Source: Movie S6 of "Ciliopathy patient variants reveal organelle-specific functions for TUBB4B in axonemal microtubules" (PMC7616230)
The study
The authors study people with primary ciliary dyskinesia (PCD), a disease of motile cilia, who carry variants in TUBB4B, a gene for one form of beta-tubulin, a building block of microtubules. They examine patient airway cells, mice and purified tubulin to ask what the variants do.

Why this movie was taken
It is one of a set of transmitted-light movies of cultured human nasal epithelial cells from a healthy control and from patients, seen from above or from the side. This one is a side view of cells from patient P1, who carries one copy of the de novo TUBB4B variant p.P259L and has airway disease and shunted hydrocephalus. Single greyscale panel; no fluorescent marker is described. Caption gives 12 fps, probably playback speed; the methods describe high-speed filming of nasal cells at over 500 frames per second and 37 °C, but the capture rate of this file is not stated. About half of the 1000 frames are repeats. No clock or scale bar is visible in the first and last frames.

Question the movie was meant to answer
What do the cilia on this patient's cells look like, and how, if at all, do they move?

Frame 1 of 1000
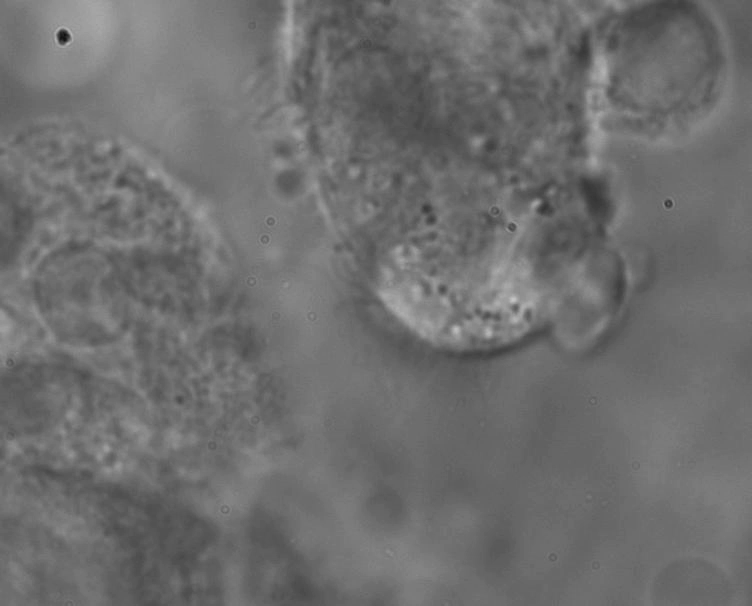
These are nasal epithelial cells, whose multiciliated members normally carry a couple of hundred motile cilia, each about 6-7 µm long, on the apical surface. Each cilium is built on a 9+2 scaffold of microtubules, alpha/beta-tubulin polymers along which dynein motors slide neighbouring doublets to bend the shaft. In healthy airway, these bends recur roughly 10 times a second or more and sweep mucus along. TUBB4B supplies much of the beta-tubulin for these axonemes. Patient P1 has one normal copy and one p.P259L copy, so the movie asks whether such a mixed tubulin pool can still build cilia of normal number and length, and whether they beat.

Here the cells are intact but show little ciliary coat. Granules and vesicles fill the cytoplasm of the central cell or cell cluster, and a rounded nucleus is probably visible in the neighbouring cells. The cluster's domed free edge, probably apical, lacks the tall, dense brush expected in profile; only a faint, short fringe borders its flank, with a few wisps higher up. These could be sparse or stunted cilia, but microvilli, or cilia out of focus, would look similar. Rounded blebs or detached cells cling to the other side. Motility cannot be judged from one frame.

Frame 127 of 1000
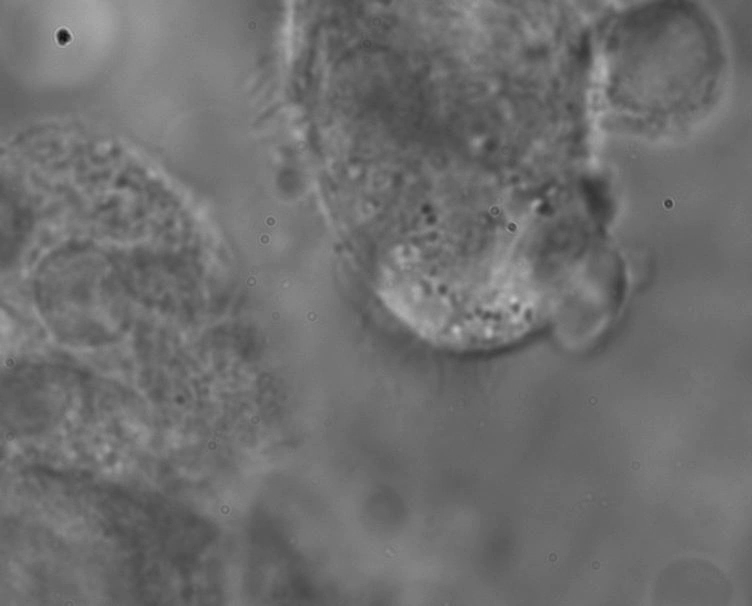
A few of this patient's cilia are beating repeatedly. Two separate shafts can be told apart. One, on the lower flank, bows away from the cell, stretches sideways as a long, fine projection, then folds back; it is fully out near frames 17, 59 and 101, about 42 frames apart. The other, at the turn from flank to dome, hangs toward the dome tip near frames 33 and 85 and splays outward in between. One shaft below the dome also swings along the edge and back, so this part of the fringe is cilia, whereas its still neighbours could be microvilli.

Granules and cell outline stay in place, and each shaft returns through the same poses, which fits dynein-driven bending of axonemes that did assemble, not passive sway. The mixed tubulin pool therefore still permits some working cilia.

The moving shafts are few and scattered, without a dense brush or coordinated wave, although out-of-focus cilia may be missed. Higher on the flank, the sharply seen slanted shaft stays still while a blurred strand sweeps past it. With the capture rate unknown, the spacing gives no frequency in hertz.

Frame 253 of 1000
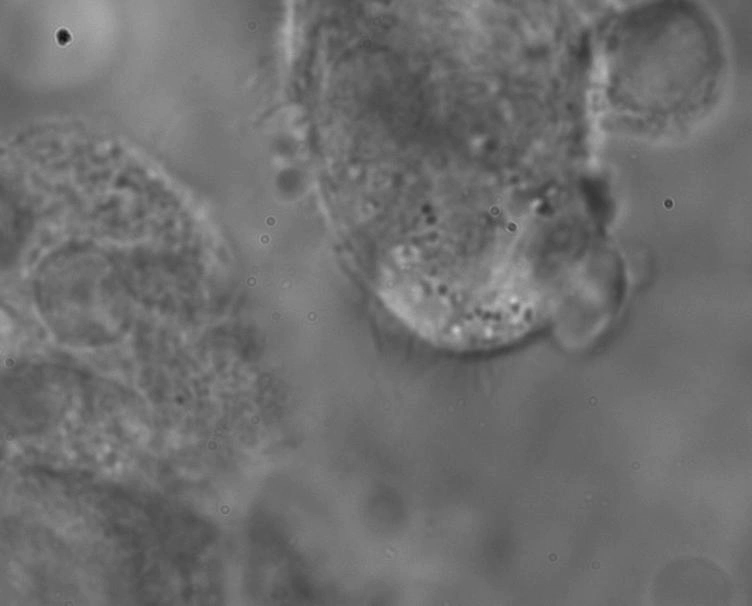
The two lower cilia keep beating, each at its own pace, so they slide in and out of step. The flank cilium stretches sideways near frames 145, 191 and 233, about 44 frames apart. The turn cilium hangs toward the dome tip near frames 141, 199 and 251, splaying outward between. Near frame 145 one is fully out while the other hangs; by about frame 230 both are out together. Such steady reversals, with granules and outline fixed, suggest axonemes that bend and recover under dynein drive, and the shifting pairing suggests that neither cilium sets the other's timing.

Higher on the flank, the in-focus slanted shafts stay fixed while a blurred strand, probably a cilium outside the focal plane, sweeps past them. Of the two small round bodies below, probably blebs or debris, the upper one changes position and clarity strongly and the lower one only rocks slightly, perhaps nudged by that strand.

Motility thus survives in at least some cilia, while the visible coat stays sparse. That would fit mutant tubulin limiting how many axonemes form more than abolishing dynein action, but this movie cannot test the mechanism.

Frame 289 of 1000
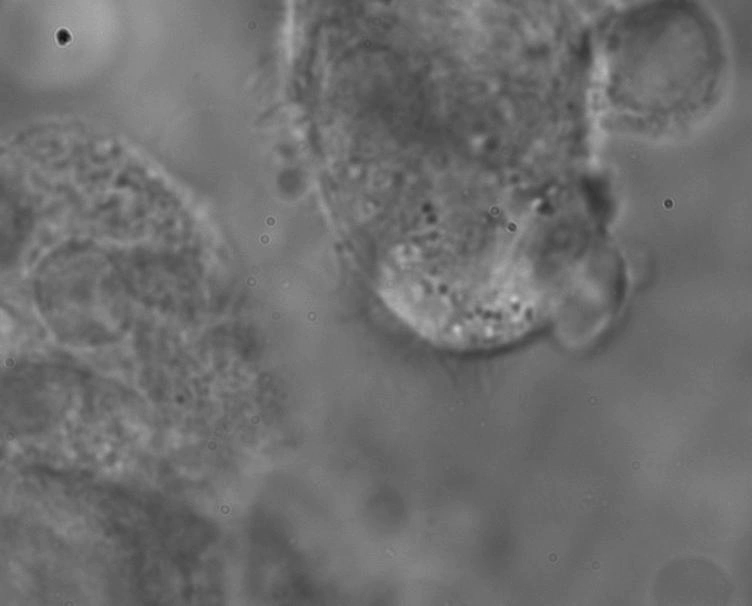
Both lower cilia swing outward together in this interval, giving a finer view of the stroke. The turn cilium leaves its hanging pose near frame 251, splays fully away from the cell by about frame 277 and is swinging back by the current frame. The flank cilium first bows away from the cell, stretches sideways, also near frame 277, and then folds: its base has swung back along the cell while its outer part still curves outward in the current frame. A bend that travels from base toward tip in this way is what dynein sliding in a flexible axoneme should give.

The shared outward phase need not mean coupling. The two were nearly opposite around frame 145, so they are probably passing through alignment because their rhythms differ.

The slanted shafts near the round bodies stay still while a blurred strand sweeps past. The upper body shifts and blurs while the lower barely moves, which suggests local pushing rather than bulk flow. I see no wave crossing the dome. With the capture rate unknown, this swing cannot be turned into a beat frequency.

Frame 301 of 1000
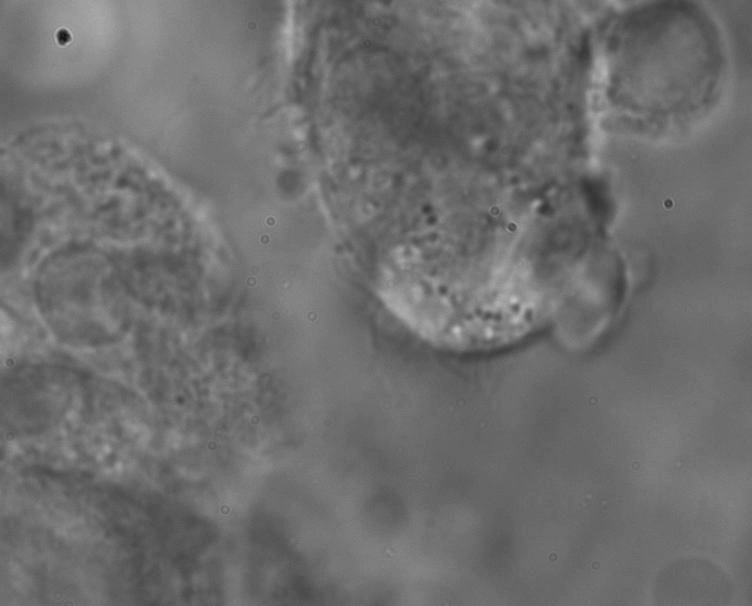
The cilium at the turn from flank to dome completes the inward part of its swing and then nearly stops. It sweeps quickly toward the cell until about frame 293, then slows and keeps almost the same hanging place and angle, pointing toward the dome tip, into the current frame. This fast approach followed by a near-pause is expected at a reversal, where dynein activity is thought to switch between opposite sides of the axoneme. The inward sweep is continuous, so the shaft is turning and not merely drifting into focus.

The flank cilium lies close along the cell at the same time. Higher on the flank, the slanted shafts beside the small round bodies keep their angle and the lower body stays put; these bodies may be tethered, so their stillness says little about how much fluid the cilia move.

Below the dome the shafts remain fine and separated, with no sign of a travelling wave. With so short a sample, the pause could be a normal part of the beat and does not show that the cilia are stiff or slow.

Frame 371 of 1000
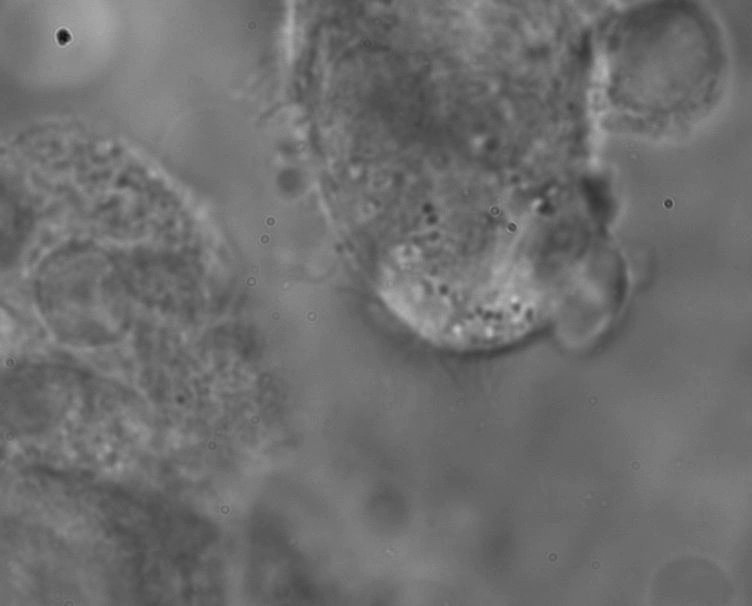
The two lower cilia beat rhythmically, but each keeps its own time. The flank cilium bows out, stretches sideways near frames 319 and 363, about 44 frames apart, and by the current frame is folding back in a deep U. The turn cilium hangs toward the dome tip near frames 301 and 351, 50 frames apart, and is close to its outward end in the current frame. The sideways projection and the hanging shaft are therefore two neighbours at different phases, not successive poses of one cilium. Regular return to the same shapes favours a repeating dynein-driven cycle over drift or focus change, and the turn cilium pauses again while hanging, so that stillness is a normal turning phase of its beat.

The flank shaft is strongly bowed, so this axoneme is flexible enough to bend. Higher up, the slanted shafts stay fixed beside the lower round body, which only rocks, while the upper one shifts. Mutant tubulin is therefore probably compatible with rhythmic beating in the few cilia visible, although a sparse, uncoordinated coat would likely move little mucus. The unknown capture rate still prevents conversion to hertz.

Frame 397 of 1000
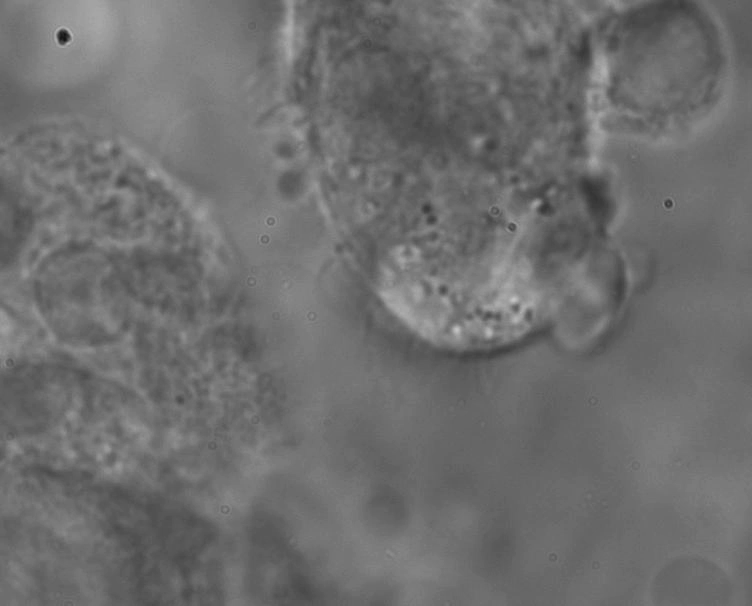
The flank cilium folds back against the cell and then starts its next outward stroke, so both halves of its beat can be followed here. At the start it is a deep U: the base swings toward the cell first and the bend travels outward to the tip. By about frame 381 the shaft lies flat along the flank, pointing toward the dome tip, and by the current frame it bows away again with its curvature reversed. The reversing, travelling bend is strong support for dynein sliding converted into bending, and shows that mutant tubulin has not made this axoneme rigid.

The turn cilium does something different over the same frames: it swings in from its outward pose and is nearly hanging by the current frame, while the flank cilium is heading out. The two are thus moving in opposite directions.

The movie does not show which way fluid is pushed, so I cannot assign power and recovery strokes. Higher up, the slanted shafts keep the same angle and the lower round body stays beside them, giving no sign of bulk flow.

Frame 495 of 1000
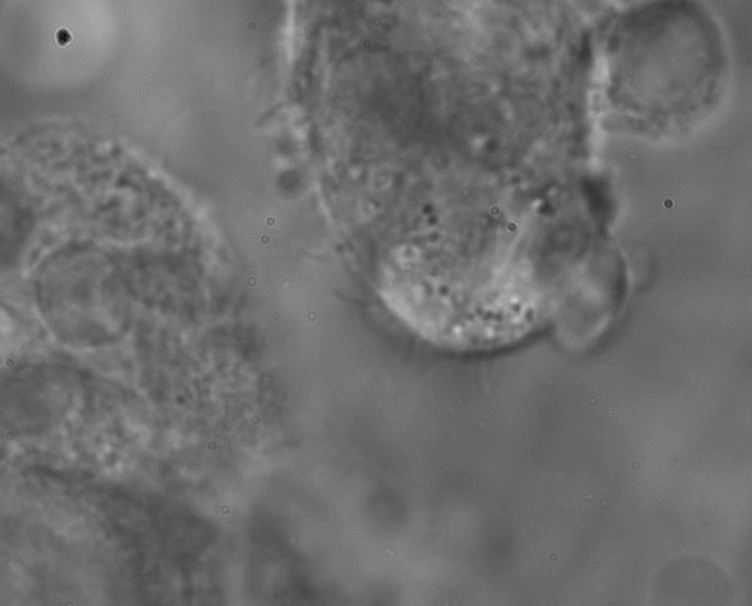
The flank and turn cilia both keep a steady beat, but at different rates, and their pairing reverses within this interval. The flank cilium is fully sideways near frames 407, 451 and 495, 44 frames apart. The turn cilium hangs near frames 405 and 459, 54 frames apart, and splays outward near frames 431 and 489. Near frame 406 one is fully out while the other hangs; by the current frame both are out together. Neither stalls, so dynein cycling continues in both axonemes, and neighbours with a fixed phase offset, as in a metachronal wave, would not change their pairing like this.

A cilium below the dome reaches the end of its swing near frame 467, about 84 frames after its last one, so a third rhythm runs on the same cell or cluster.

Higher up, the slanted shafts hold the same angle while the blurred strand passes, and the lower round body stays in place. The fringe below the dome is still thin: individual beating persists, but a dense coat and common timing are lacking.

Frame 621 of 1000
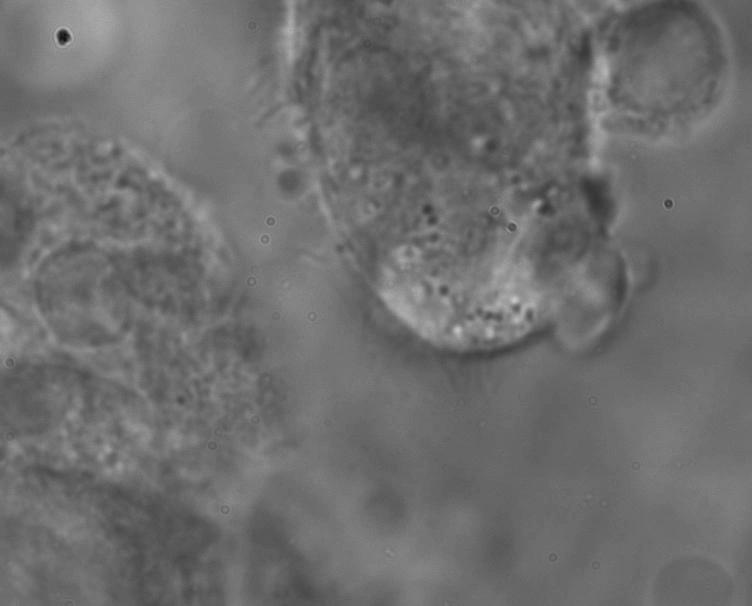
The flank cilium keeps its rhythm while the turn cilium falls out of step with it again. The flank cilium stretches sideways near frames 535, 577 and 621, 40 to 44 frames apart. The turn cilium hangs near frames 513, 563 and 615, 50 to 52 frames apart. Both were out together at the start and again near frame 537, but by the current frame the flank cilium is out while the turn cilium hangs. The splayed shaft seen at the turn last time has not been lost: it has swung inward. The two groups therefore do not keep a fixed pairing, which suggests that each axoneme runs on its own clock with little coupling through the fluid.

The flank projection is curved near its outward end, as an axoneme carrying a bend would be.

Higher up, the same slanted shafts remain still. The upper round body changes clarity and place, whereas the lower one stays beside it, with no sign of bulk flow. The coat remains sparse, so the loss of common timing falls on very few cilia.

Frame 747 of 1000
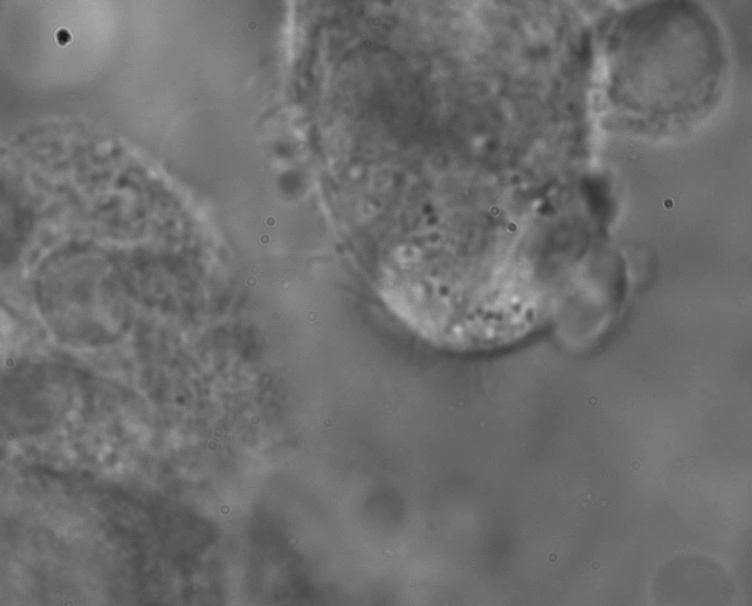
The two lower cilia drift from opposite phases back into step, with no tiring or stalling. The flank cilium is fully sideways near frames 665 and 707, 42 frames apart, and is nearly there again in the current frame. The turn cilium hangs near frames 671 and 725, 54 frames apart, so near frame 668 one is out while the other hangs. It then gains an outward phase close to the flank cilium's: both are out or nearly out near frame 704 and again in the current frame, where the splayed shaft and the projection appear together.

This changing pairing follows from two rhythms of different length. Close cilia often lock through the fluid they share, so these axonemes are probably too few or too far apart to entrain each other, or differ too much in intrinsic rate.

Below the dome, another cilium ends its swing near frames 637 and 712, more slowly still. The slanted shafts beside the round bodies stay fixed. The few axonemes present sustain dynein-driven bending, but not as a coordinated field.

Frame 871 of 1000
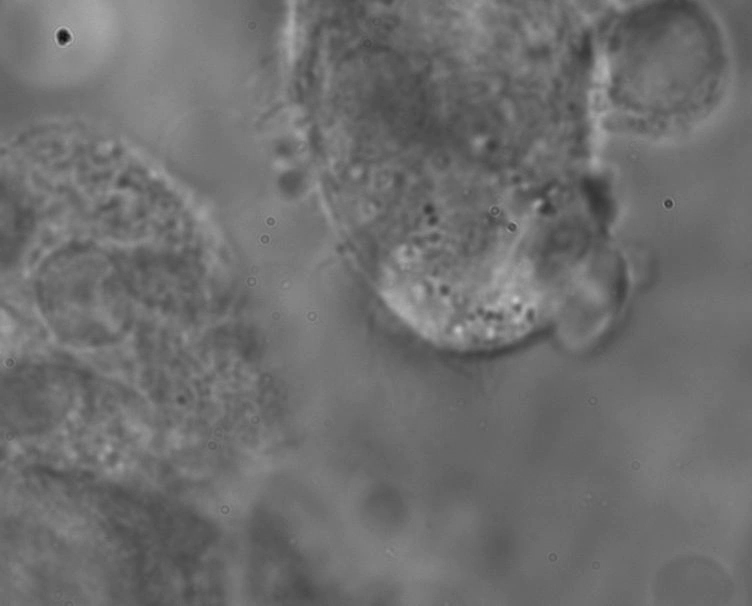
The flank cilium's beat stays even, and the confusing mix of poses comes from its neighbour keeping another rhythm. The flank cilium stretches sideways near frames 751, 793 and 833, 40 to 42 frames apart, and in the current frame it is a faint arc on its way out again. The turn cilium splays outward near frames 751, 799 and 847, 48 frames apart, and hangs toward the dome tip in the current frame. They begin the interval out together and end it almost opposite. Nothing suggests that dyneins have stalled: each shaft is simply in a less conspicuous phase.

A cilium below the dome also completes two swings, ending near frames 789 and 867, about 78 frames apart. At least three rhythms therefore coexist on one cell or cluster, which looks like dyskinesia of the field even though each cilium is fairly regular.

Higher up, the slanted shafts stay fixed; the upper round body shifts and the lower only rocks. Bending persists in a few axonemes, without visible coordination across the sparse coat.

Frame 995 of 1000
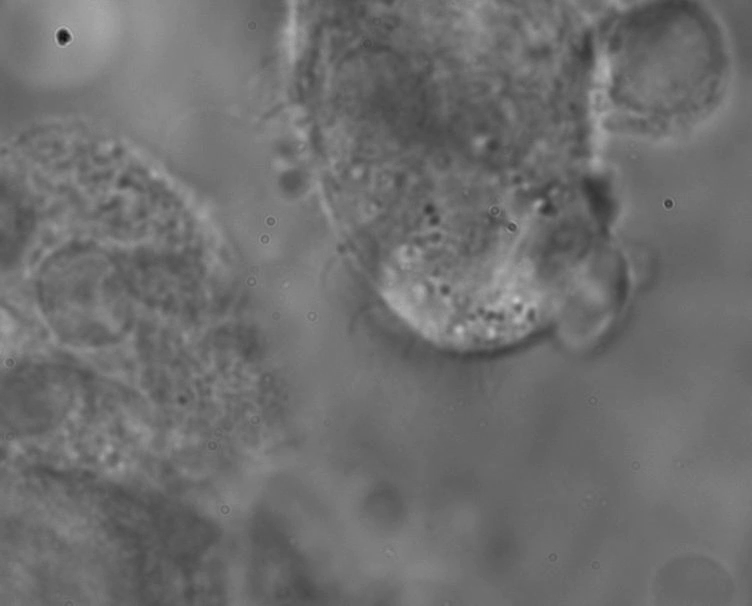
The lower cilia are still beating at the end of the movie, each in its own rhythm. The flank cilium stretches sideways near frames 879, 923 and 963, 40 to 44 frames apart. The turn cilium hangs near frames 879, 935 and 983, 48 to 56 frames apart. They are opposite near frame 879 and out together near frame 962, so their relative timing has again slipped by about half a cycle.

The last views show one flank stroke in order. A faint hook farther out from the cell is the folding return near frame 975; the shaft then lies along the flank near frame 984, and by the current frame it bulges away as an arc while the turn cilium swings outward below it. Its curvature reverses between hook and arc, as expected when dynein activity switches sides of the axoneme.

The slanted shafts higher up barely move. This patient's cell keeps a few flexible, motile cilia but no visible dense coat or coordinated wave. Sparse axonemes and missing common timing are probably the main faults here, though one focal plane cannot count cilia or establish a normal stroke.

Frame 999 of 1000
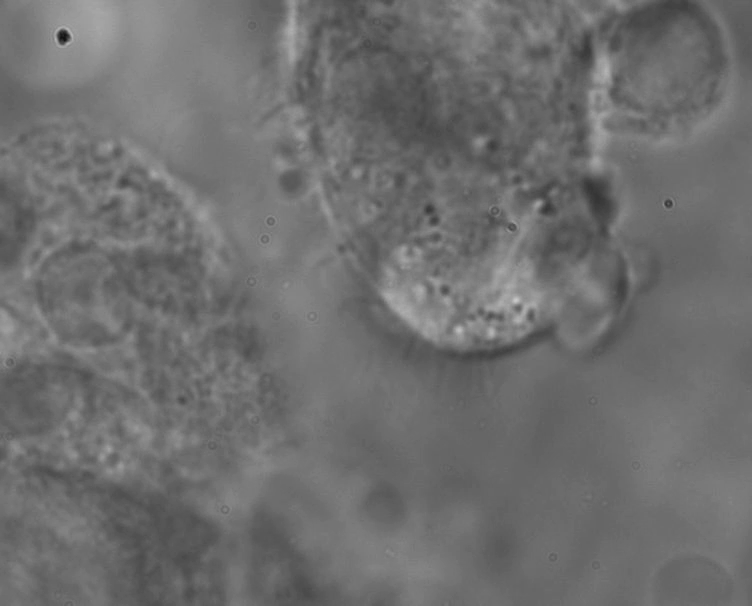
Both lower cilia are in the middle of an outward swing as the movie ends. The flank shaft starts as an arc bulging away from the cell, with its tip toward the dome. Its base then lifts outward and it ends as a shorter-looking sideways projection, so the arc and the long projection are one cilium at different phases. The turn cilium, lower down, also swings outward over these four frames, and its bent shaft becomes fainter without vanishing.

Four frames are under a tenth of the flank cilium's roughly 43-frame cycle. The speed is that of its usual outward stroke, not an exceptional flick, and contrasts with the brief pause of the turn cilium at its hanging reversal. Bending of this kind while the cell stays still fits dynein-driven sliding in flexible axonemes, though part of the shortening could be the tip leaving focus.

The slanted shafts and round bodies higher up hardly move. The movie thus ends with active bending in a few cilia, but no dense coat or evident wave to clear mucus effectively.

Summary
Airway cilia bend when axonemal dyneins slide neighbouring microtubule doublets, and many cilia together normally move mucus. This patient's axonemes draw on a mixed pool of normal and p.P259L TUBB4B. The central cell or cluster carries only a thin, scattered fringe throughout, yet several cilia beat from the start to the end while granules and outline stay in place. The flank cilium bows out, stretches sideways and folds back from base to tip every 43 frames (range 40-46). Its neighbour at the turn to the dome hangs, pauses and splays outward every 53 frames (48-58). They are therefore opposite near frames 145, 406, 618 and 879, and out together near frames 59, 277, 537, 751 and 962. A cilium below the dome swings about every 80 frames, and a blurred strand high on the flank about every 51. An out-of-focus spot off the flank, probably a ciliary tip, moves about every 89. Slanted shafts higher up stay still. Dynein-driven beating is the likeliest cause, inferred from motion alone.

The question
The movie answers most of it. Visible cilia are few, thin and separated, and at least three clearly beat with reversing bends, but without common timing. In the healthy side view (Movie S3), a dense brush repeats every 15-16 frames at nearly every place sampled along the edge. The authors' caption describes this patient's cilia as sparse, short and slow, with a dyskinetic beat; the sparseness and lack of coordination are plain here. If the control and this film share a capture rate, and half of this film's frames are repeats, these cilia beat about 1.4 to 2.9 times more slowly than the control, but neither rate is given. Healthy nasal cilia beat at about 10 Hz (PMC7545929). Without a scale bar I cannot give length, and clearance was not measured. Mice lacking Tubb4b also have few, short airway cilia (PMC10820790), which fits the variant causing the sparse coat, but one cell cannot prove it.

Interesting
1. Neighbouring cilia do not lock. The flank and turn cilia slip through in-step and opposite phases about four times. Sparse cilia may be too far apart to couple through fluid; in isolated Volvox cells, synchrony weakens with distance (PMC4113993). Axonemes with different mutant tubulin content might also differ in rate. The slipping is clear; its cause is uncertain. Test: compare phase locking with cilium spacing in patient and control cells.

2. Single cilia still make a regular, complete-looking cycle. In the flank cilium a bend travels from base to tip and curvature reverses (frames 371-397). Poor coordination and number may therefore matter more than inability to bend, or subtler waveform faults may be hidden out of plane. Confidence is moderate. Test: trace three-dimensional waveforms at a known frame rate.

3. Still and moving shafts lie side by side on the upper flank: slanted shafts stay fixed while a blurred strand sweeps past and two round bodies rock without leaving. The still shafts may be immotile cilia, obstructed cilia or microvilli, and the bodies may be tethered. The difference is clear; the identities are not. Test: stain axonemes, membrane and mucin, and add tracer beads.

